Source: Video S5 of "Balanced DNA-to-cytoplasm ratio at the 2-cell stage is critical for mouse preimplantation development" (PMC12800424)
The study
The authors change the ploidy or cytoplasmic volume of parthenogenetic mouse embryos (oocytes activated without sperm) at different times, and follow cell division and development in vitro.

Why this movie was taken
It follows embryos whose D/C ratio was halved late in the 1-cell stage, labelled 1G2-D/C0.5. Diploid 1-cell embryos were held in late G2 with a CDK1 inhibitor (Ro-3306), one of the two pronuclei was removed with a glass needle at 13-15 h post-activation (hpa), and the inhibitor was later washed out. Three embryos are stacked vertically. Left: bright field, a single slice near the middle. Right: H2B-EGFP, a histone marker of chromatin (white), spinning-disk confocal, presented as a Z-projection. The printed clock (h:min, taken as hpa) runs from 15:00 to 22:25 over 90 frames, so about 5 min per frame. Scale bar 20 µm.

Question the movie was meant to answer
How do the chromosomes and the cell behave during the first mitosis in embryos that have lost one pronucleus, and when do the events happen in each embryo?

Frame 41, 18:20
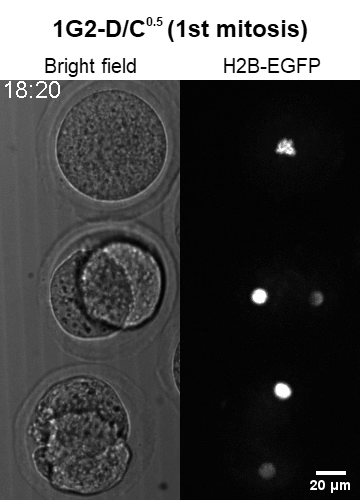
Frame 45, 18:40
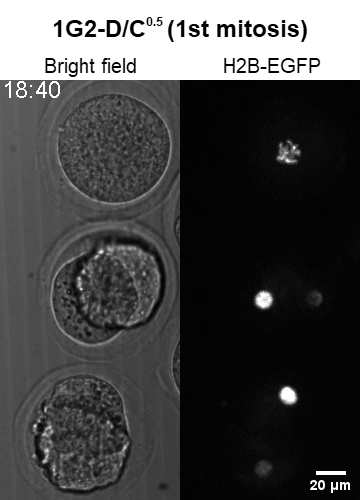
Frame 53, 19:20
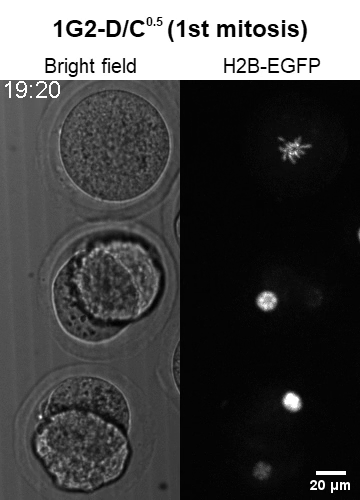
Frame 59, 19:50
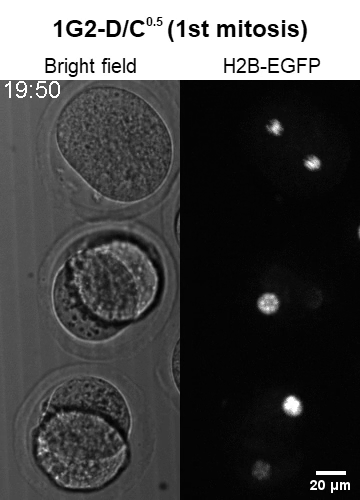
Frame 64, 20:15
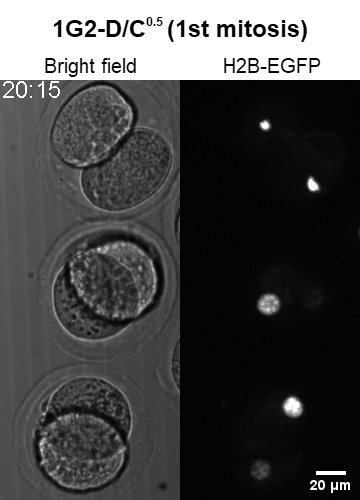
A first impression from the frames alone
A wide chromosome star persists until about 10 min before anaphase, with no clear plate seen. Seen: the chromosomes hold a radial star about 22 µm across, with a crowded centre and long outward arms, from about 19:05. The star is still recognisable, though smaller, at 19:35; sets separate in the image plane by 19:45. The other embryos show more compact masses for longer. Inference: either a plate seen end-on turned by up to 90 degrees within about 10 min, or the star was a ball or ring around a poorly bipolar, acentriolar spindle that became bipolar late. With few chromosomes in a large cytoplasm, crowding may be too weak to flatten the array early. The projection cannot separate these.

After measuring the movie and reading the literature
One embryo's chromosomes gather late before dividing
In one of three mouse embryos that had lost one of their two nuclei, the chromosomes stayed spread in a wide star until 20-25 minutes before they separated, against 50 and 65 minutes in the other two, although the whole division step took about the same time in all three.

Three limits come first. The movie has no spindle marker, only a projection, and no intact embryo in first mitosis. Bipolarity, tilt and any effect of losing a pronucleus therefore cannot be tested here.

In all 3 of 3 embryos the condensing chromosomes collapse into a clump, open into a star with arms pointing out, tighten and split. The star the first reader saw in the top embryo is real but not special: peak widths are 23.7 µm (top), 24.2 (middle) and 22.4 (bottom).

What sets 1 of 3 apart is when it ends. The top star keeps at least 85% of its peak width until 20-25 min before the sets are seen apart, against 65 min in the middle embryo and 50 in the bottom, in that order at 7 of 7 intensity cuts. The reader's "about 10 min" is too short. "No clear plate" is partly right. In the last 15 min the top mass is about 1.2-1.3 times wider across the division axis than along it, weaker than in the others, and this plate nearly disappears if the axis is misjudged by 15 degrees in one direction.

An ordinary plate seen face-on is not the easiest reading. The aligned plates of the other two embryos are about 15.5-18 µm across, so turning one would not give 22-24 µm, and the top array also narrows slightly across the axis. It lacks a sustained central hole. Against my reading, its outline was elongated at 55 min, nearly round at 35 and elongated again at 15, which some tilting would explain. A wide ring that turned while tightening remains possible with Z steps of 4-8 µm.

I favour a prometaphase rosette that gathered late. Collapse to separation took about 95, 100 and 85-90 min, within or close to the published 90-120 min for normal mouse first mitosis. Two separated sets formed in all three. Scarcity of chromosomes as the cause is not supported: 2 of 3 embryos share the ratio and gathered earlier.

The source calls this division normal and scores 27 such mitoses, plus 275 in its diploid and haploid groups, by outcome only. It times the second mitosis, not this one. The rosette is a known step, and zygotes are reported to hold APC/C activity until a plate forms. What is left as new is a two- to threefold spread in star-to-anaphase time among three embryos: an anecdote. Timing plate formation in the authors' Z-stacks, with sham controls, would settle it.

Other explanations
1. Flat plate or wide equatorial ring seen tilted or face-on, turning into view before anaphase (about 27%). For: near-isotropic outline at -40 to -25 min (1.03-1.11) after an earlier elongated phase; foci inside, arms out. Against: wider than the aligned plates of the other 2 embryos, no sustained central hole (small dip only at frames 46 and 51), and the width across the axis also shrinks, which a rigid turn does not predict. A wide ring that turned while tightening is not excluded. The turn would have had 20-25 min, not 10. The deciding test (Z-stack) cannot be run.
2. Poorly bipolar acentriolar spindle that became bipolar late (about 10%; could also be the cause of late gathering). For: the source shows monopolar-like and small spindles in haploids at the second mitosis (mmc3). Against: two separated sets in all three embryos, total time not prolonged, over 90% of first mitoses scored normal by the authors. Untested: no tubulin here.
3. Threshold, saturation or brightness artefact (under 3%). The order of star endings is the same at 7 of 7 cuts.
4. Few chromosomes in a large cell flatten slowly (a cause, not a geometry): weakened by 2 of 3 embryos; no control.
5. Individual delay or handling, since this embryo's nucleus broke down about 2.5 h later than the others: possible, untested.

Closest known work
Nearest: PMC5575289 (opened, passages): mouse first mitosis is normally 90-120 min because APC/C activation is delayed. Same stage and matching total time; differs in using two-pronucleus zygotes, with no star-persistence measure in the passages read.
PMC10965688 (opened, passages): in zygotes securin destruction waits for spindle completion and a metaphase plate. Bears on anaphase following late gathering; differs in no pronucleus-removed embryos.
PMC5832872 (opened, passages): the prometaphase rosette is a typical step before congression and the equatorial ring. Same geometry, not in embryos.
PMC12800424 (source; opened): first mitosis scored normal, no plate timing seen.
What is left as new: only that star-to-anaphase time differed two- to threefold between 3 such embryos with similar total time.
Not opened, search openings only: PMC3898710, PMC6811537, PMC8563290. Dual-spindle and transitional-metaphase-arrest work is cited in the opened papers; I did not open it.

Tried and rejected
Axis test at 7 cuts and -15/0/+15 degrees: star-ending order holds 7 of 7; the top plate fails at -15 (0-5 min). Orientation and width. Face-on ring by radial profile: no sustained hole in the top star; the mmc7 lower blastomere has one (centre 19-40 against peak 105-120, frames 8-10). Saturation and repeated frames: not the cause. First-mitosis control: none in four opened movies. Monotonic flattening: not shown, the ratio dips and recovers. Set brightness after separation not used, because saturation and depth distort it. Earlier wording that segregation was complete and clean was narrowed to two separated sets.

